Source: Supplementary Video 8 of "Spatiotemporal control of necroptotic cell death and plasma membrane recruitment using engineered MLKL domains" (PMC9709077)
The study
The authors build light-activated versions of MLKL, the protein that carries out necroptosis (a form of programmed necrotic cell death), by fusing part of it to CRY2olig, a plant photoreceptor domain that oligomerizes in blue light. They use them in cultured human HEK293T cells to study necroptosis and responses to it.

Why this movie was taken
It is part of the work on signaling between cells. Two HEK293T populations were transfected separately, then co-cultured. One expresses FLAG-MLKL-CRY2olig-EGFP (green), which shows where the light-activated MLKL is. The other, the bystander cells, expresses mCh-C2-PKCg (red), the C2 domain of PKC gamma fused to mCherry; its position in the cytosol or at the plasma membrane is the readout of PKC gamma activation. Single-panel composite of both channels, live confocal imaging. The printed clock (read as min:s after the first blue light stimulation) runs from 02:00 to 07:13, 314 frames, about 1 s apart. No scale bar is given.

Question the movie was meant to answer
What happens to the MLKL-expressing cell after light, and does the sensor in the surrounding cells change, and if so when and for how long?

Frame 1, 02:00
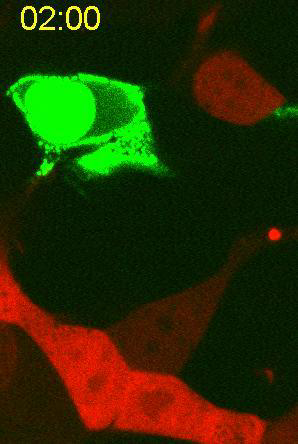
Two HEK293T populations share this dish: one carries a light-triggered executioner, the other reports how neighbours respond. In natural necroptosis, RIPK3 phosphorylates MLKL, which oligomerizes and permeabilizes the plasma membrane. Here blue light clusters CRY2olig and so bypasses the upstream kinases. In bystanders, the PKC gamma C2 domain normally stays soluble; when cytosolic calcium rises, calcium lets it bind acidic lipids, chiefly phosphatidylserine, on the inner plasma membrane. The experiment asks whether a failing MLKL cell sends out a signal, perhaps leaked ATP acting on purinergic receptors, that raises calcium next door.

Two minutes after the first light, the MLKL cell already holds much of its MLKL along the cell edge and in granular patches, consistent with oligomers at membranes, though there is no pre-light frame for comparison. The large, round, saturated body is almost certainly the nucleus: in the authors' other movies, light draws MLKL out of the cytosol to the plasma membrane while a nuclear pool stays behind, and propidium iodide later stains just such a body. MLKL is known to shuttle through the nucleus (PMC6123744). The dimmer oval pressed against it is then probably cytosol drained of MLKL. The angular outline suggests the cell has not fully ballooned.

The bystanders look at rest: the C2 sensor is diffuse through their cell bodies, sparing small dark areas, with no membrane rim, despite different expression levels. Most bodies lie well away from the MLKL cell, but one bystander sends a faint process to its beaded corner, so contact and diffusion could both carry a signal.

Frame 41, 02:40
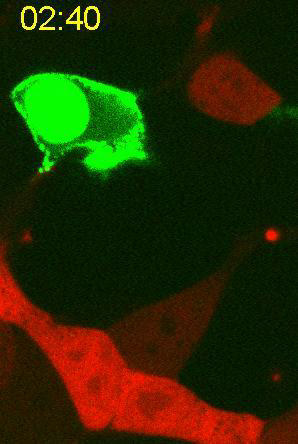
The MLKL cell is losing its spread shape, gradually over the 40 seconds rather than in one sudden rupture; its footprint in this section falls by about 13%. The corner beside its MLKL-rich lobe draws in, fine processes beneath it shorten, and the far edge begins to smooth. The holes in the granular MLKL-rich region close up as that region compacts. Membrane leakage is probably disturbing ion balance, letting in calcium and weakening adhesion or increasing cortical contraction. One optical section can't measure volume, and compaction could bring MLKL clusters together without new recruitment.

The nucleus shrinks too, its section losing about a tenth of its area while its border stays sharp. Water loss, compression by the gathering cytoplasm or a small change of focal level could each do this. The cell still retains strong MLKL signal, although saturation could hide a modest loss.

The bystanders' C2 sensor remains diffuse with no membrane rim, so there is no sign of PKC gamma-type activation: the MLKL cell's shape change has begun before any visible neighbour response.

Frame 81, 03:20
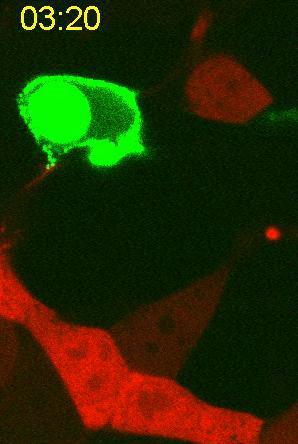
The MLKL cell keeps compacting, mostly before about 03:10, without bursting. Its outer edge rounds further, the flat MLKL-rich patch beside its beaded corner gathers into a smooth lobe, and the remaining granular gaps there fill in. The nucleus loses roughly another tenth of its section, most of it by about 03:00. The drained pocket of cytosol beside it gains a sharper border, as expected if thick, MLKL-rich cytoplasm and cortex press around it, although a slight focus change could do the same. Contraction or detachment of the cortex would explain the gathering, and the lobe may be an early bleb. The retained signal argues against gross rupture.

The bystander process at the MLKL cell's beaded corner becomes narrower and brighter over this interval. That could be sensor binding its membrane in a local calcium rise, but stretching by the retracting cell or movement into focus is equally plausible. Late in the interval a second contact becomes visible: the lone bystander on the far side extends a faint, thin process to the MLKL cell's opposite corner. Bystander cell bodies still hold C2 diffusely, so no cell-wide PKC gamma-type response is visible.

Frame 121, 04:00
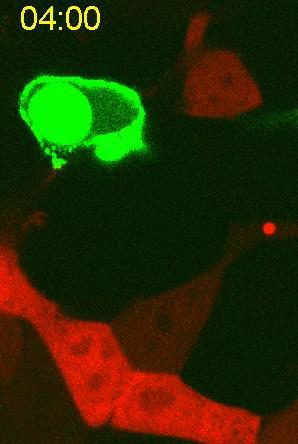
The MLKL cell has stopped shrinking and is now rearranging what it has gathered: its footprint and nucleus hold almost the same size throughout these 40 seconds. Its lobe joins the main body along a broader base, so it looks less like an isolated bleb and more like cytoplasm being drawn in. At the corner touching the bystander, separate MLKL beads merge into a clump by about 03:40, perhaps membrane fragments or processes collapsing as adhesion fails. The strong MLKL signal persists, so membrane damage has not yet become gross leakage.

The bystander process touching that corner brightens briefly, around 03:27, then fades to a faint thread by 03:40. A small ruffle-like tuft appears farther back along it and stays. A brief local calcium rise recruiting C2 remains possible, but the new tuft makes remodelling or movement through the focal plane at least as likely.

The lone bystander draws in its pointed corner, mostly after 03:40, so its shape changes too, while its thin process still reaches the MLKL cell. Ordinary motility could explain this. C2 stays diffuse in all bystander bodies, with no membrane rim, so cell-wide PKC gamma-type activation has still not begun.

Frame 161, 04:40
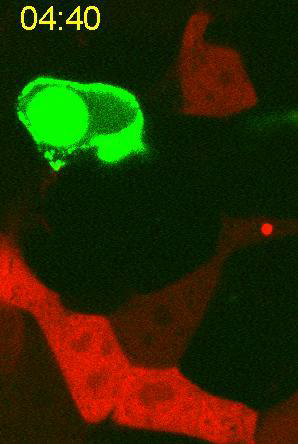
The MLKL cell stays on its plateau: its outline and lobe have barely changed for about a minute and a half, and it keeps its strong MLKL signal without ballooning or bursting. Membrane damage and repair may be in temporary balance; in other necroptotic cells, ESCRT-III removes damaged membrane and delays lysis (PMC9622947). The outer rim beside the nucleus becomes slightly beaded, which could reflect MLKL clustering or small membrane buds, but no shedding is visible. A dim gap of drained cytosol separates the nucleus from that rim, and the nucleus slowly resumes shrinking.

Two earlier readings need softening: the bystander's tuft fades by about 04:20, and the MLKL clump at the corner separates into beads again, so focus or movement probably contributed to both.

The lone bystander's body and one of its processes now join through a broader neck, consistent with ordinary remodelling or a focus change. C2 remains diffuse in every bystander body, so compaction in the MLKL cell has still triggered no visible PKC gamma-type response.

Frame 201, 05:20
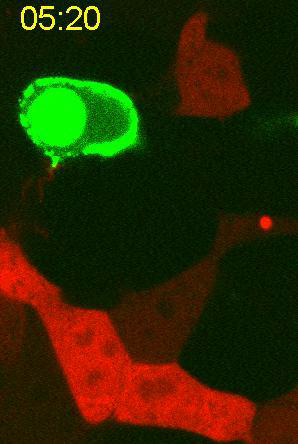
The MLKL cell leaves its plateau and rounds up, mostly after about 04:55: the lobe flattens and is taken into the rim, leaving a smooth oval outline and a footprint about 7% smaller. A lobe that merges back like this fits retracting cytoplasm better than a bleb about to detach. The nucleus loses nearly another tenth of its section, and the drained pocket of cytosol beside it grows taller and rounder, filling the space that the thick cytoplasm and the nucleus give up. Water entering the cytosol could add to this, as could a slight focus change. The rim beside the nucleus breaks further into separate MLKL-rich blocks, suggesting continued clustering or membrane remodelling. The strong signal still argues against rupture.

At the cell's beaded corner, the bystander's contact resolves into two thin strands. They look like filopodia or retraction fibres, but are too faint to show C2 recruitment. The lone bystander reshapes slightly, and C2 stays diffuse in all bystander bodies: even this rounding has triggered no visible PKC gamma-type response.

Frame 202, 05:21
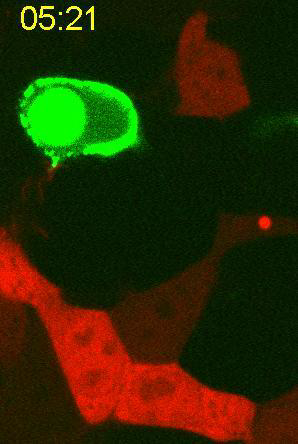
Neither population visibly changes in this one second. The MLKL cell keeps its smooth, rounded outline, its broken, beaded rim and its strong signal, so the recent rounding is not ending in abrupt rupture here.

The brightly labelled bystanders below still hold the C2 sensor throughout their cell bodies, with no rim at their free edges or where they touch each other, and no loss of sensor from the interior. C2 domains of conventional PKCs typically reach the membrane within seconds of a calcium rise, so the sensor's even spread suggests that cytosolic calcium is still below the level needed for visible binding. A small or very local rise could escape detection.

The thin strands near the MLKL cell and the faint MLKL-positive process on the far side look slightly clearer, but no more than frame-to-frame flicker would explain, so I would not read them as sensor recruitment or new growth.

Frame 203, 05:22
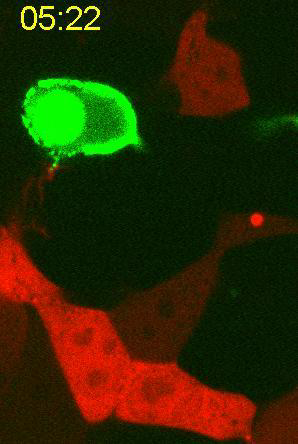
Both populations change together within this single second, so this is probably a slight refocus or an unrecorded pause, not a burst of necroptotic activity. The MLKL cell regains a pointed corner with a faint tail at the end away from the nucleus, and the nuclear section narrows by about a tenth in the same step. Meanwhile the lone bystander also changes outline and a bright sensor-filled body in another bystander shifts along its process.

The returning corner weakens my reading at 05:20: some of that smooth rounding may have come from the imaging plane, since a cell can round up above while its attached edge keeps its points.

At the contact site, the MLKL clump now appears as a chain of small beads reaching into the bystander's process, whose strands are clearer. These could be MLKL-rich membrane remnants or retraction fibres touching the neighbour, but no transfer is shown. The MLKL cell keeps its strong signal, and C2 stays diffuse in the bystander bodies, so neither gross rupture nor a cell-wide PKC gamma-type response is evident.

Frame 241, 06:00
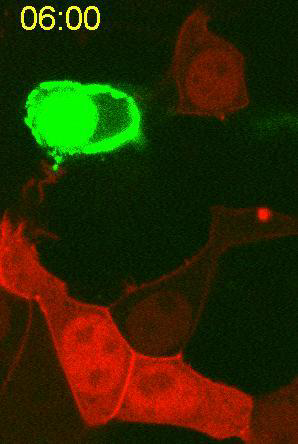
The MLKL cell fails first and its neighbours answer about two seconds later. It changes little until 05:56; at 05:57 its nucleus abruptly begins to swell, gaining about a third in section by 06:00 after minutes of shrinking. From 05:57 to 05:59 the cortex beside the drained cytosol thins and indents, and a faint MLKL haze appears just outside it. Sudden permeabilization, with water rushing in and a thin bleb or leaked protein making the haze, would explain all three. Most MLKL remains, and the cortex is still continuous at 06:00.

C2 moves to the plasma membrane in bystanders near and far at 05:59 to 06:00, after almost four minutes at rest. Rims light up at free edges and cell contacts, and cytosol dims, most completely in a weakly expressing cell, which loses about half its cytosolic sensor. This fits a cytosolic calcium rise and PKC gamma-type activation. The lone bystander responds with the rest, so a diffusible signal, perhaps ATP, is more likely than spread between touching bystanders, although its thin process lies beside the failing cortex. Spikes on the bystander nearest the beaded contact may be existing protrusions newly outlined by C2. The sensor left in each nucleus makes it stand out, which shows that at least some of the small dark areas noted earlier are probably nucleoli.

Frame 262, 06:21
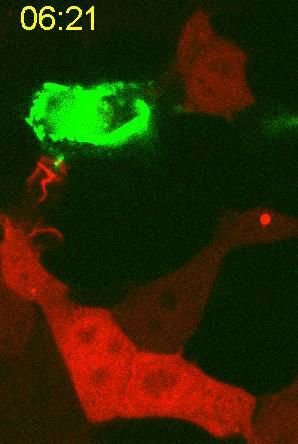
The bystanders' calcium response is a pulse: about 20 seconds after it began, C2 is largely back in the cytosol. The weakly expressing cell loses its rim first, by about 06:10, while the lone bystander and the strongly expressing pair recover several seconds later and the lone one is not quite complete. As cytosol refills, nuclei stop standing out. Pumps have probably lowered calcium, helped by receptor desensitization or dilution of the signal.

The recovery comes while the MLKL cell is still failing. Its thinned cortex parts at 06:02 to 06:04, one edge curling inward, and breaks into beads around an open gap by 06:18. The swollen nucleus then loses its sharp border and part of its MLKL, so both envelope and plasma membrane have probably become leaky; my earlier case against gross rupture no longer holds. From about 06:10 a weak new signal in the sensor's channel builds over the nucleus. A stain entering dead nuclei would look like this, but none is listed here, so its source is uncertain.

The processes touching the dying cell respond more strongly. Beside the gap, a spot of C2 on the lone bystander's process peaks near 06:10 and fades by 06:20. At the beaded corner, MLKL beads separate from their cell and overlap the other process, whose folded strands brighten even as cell-wide C2 binding fades. Locally sustained calcium or ruffling could explain this; uptake isn't shown.

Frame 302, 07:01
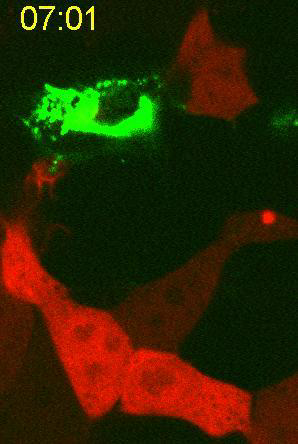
The MLKL cell is now emptying into a remnant. The diffuse MLKL beside the beaded rim, already thinned by rupture, falls again between 06:34 and 06:41 and once more just before 07:01, leaving bright clusters around dark voids. The drained pocket also clears of haze, while the broken far cortex remains a row of separate beads. Soluble MLKL is probably escaping through the failed membrane while oligomers stay bound to membrane remnants. A dense block persists beside the pocket; it is probably the collapsed nucleus, because the new signal in the sensor's channel keeps building over it until about 06:55. Loss is therefore partial, and a focus change may exaggerate it.

The bystanders show no second calcium pulse: C2 stays cytosolic, with no rim, even as the source keeps failing. That suggests a brief burst of signal or desensitized receptors. The strongly expressing cells part at one end of their contact and brighten in places, perhaps contracting and thickening after the pulse. Meanwhile, the folded strands at the MLKL contact and the arched protrusion nearby shorten and fade. Late C2 release or ruffle collapse would explain that, but an upward focus drift could produce both changes. The MLKL beads still overlap the bystander's process, without proof of uptake.

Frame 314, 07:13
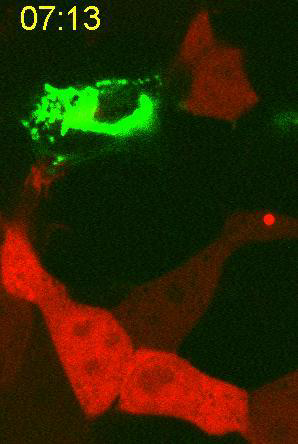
The MLKL cell is settling into a remnant, and its loss is now slow: the dense block, probably the collapsed nucleus, and the thick cortex beside the drained pocket thin only slightly, while the clusters around the voids hold their pattern. Oligomers bound to collapsed membrane would persist like this after soluble protein has left. The faint haze between this remnant and the beaded contact gains a fine, straight edge by 07:13, so at least part of it is probably a thin membrane sheet or bleb wall rather than freely leaked MLKL.

At the contact, the MLKL bead deeper over the bystander's process fades from about 07:07, while those nearer the MLKL cell brighten and line up. The process's folded strands shorten further. Retraction or focus drift fits this better than progressive uptake.

C2 stays cytosolic in every bystander body, with no rim. To the movie's end, then, neighbours show one pulse of PKC gamma-type activation, lasting about 20 seconds and beginning about two seconds after the MLKL cell's abrupt failure rather than during its earlier compaction.

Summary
Blue light clusters CRY2olig-fused MLKL, bypassing the kinases that normally activate it, so that MLKL can damage membranes. In bystanders, a rise in cytosolic calcium should bring the PKC gamma C2 domain to the plasma membrane. From 02:00 to about 03:10, the MLKL cell draws in its edges and compacts without bursting. It then holds its size until about 04:55 and rounds up further, although changes of focus may contribute. Its MLKL-filled nucleus shrinks over the same minutes. All this time C2 stays cytosolic in the bystander bodies. At 05:57 the nucleus suddenly begins to swell and the cortex beside the drained cytosol thins. At 05:59 to 06:00 C2 outlines the bystanders' membranes and their cytosol dims; it is largely back in the cytosol by about 06:21. Meanwhile the MLKL cell's cortex parts at 06:02 to 06:04 and fragments by 06:18. Diffuse MLKL is lost from about 06:05, in steps, leaving bright clusters that last to 07:13. This probably reflects rupture, with oligomers kept on membrane remnants.

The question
The movie answers most of this. After light, the MLKL cell compacts, pauses and rounds for minutes, then fails abruptly and becomes a partly emptied remnant (04:00, 05:21, 06:00, 07:13). The sensor clearly changes: it is cytosolic at 05:21, at the membrane at 06:00 and largely cytosolic again by 06:21. This is one pulse of about 20 seconds, almost four minutes into the movie, with no second pulse by 07:13. The first sign of failure precedes it by about two seconds, and the visible gap opens two to five seconds after it starts, so small leaks probably came first. In the authors' companion movie, calcium in bystanders likewise rises just after the MLKL cell's nucleus swells and its cortex breaks. One MLKL cell without a control here cannot prove cause or identify the signal. The readout is C2 binding, not calcium or PKC gamma kinase activity.

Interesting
1. Separated bystanders respond within about a second of each other, including a lone one. A diffusible signal such as ATP, which drives injury-evoked calcium waves in other epithelial cells (PMC2857883), could explain this. The near-synchrony is clear, but the mediator is a guess, and thin processes from two bystanders touch the MLKL cell and gain extra C2 there. Faster wide-field imaging could test whether delay grows with distance, and apyrase or purinergic blockers whether ATP is needed.

2. The MLKL cell compacts and pauses before it fails, while its rim becomes beaded. Membrane repair may delay rupture; I am moderately sure of the delay but not of repair. Imaging calcium, a membrane-impermeant dye and CHMP4B, with ESCRT-III disrupted, would test this. A dye would also settle what produces the late signal over the dying nucleus.

3. A weakly expressing bystander clears about half its cytosolic C2, against roughly a fifth to a third in the strongest expressers, and loses its rim first. Abundant sensor might saturate membrane sites or buffer calcium, or cells may simply differ. The difference is clear, but few cells show it. Pairing graded C2 expression with an independent calcium reporter would separate these possibilities.

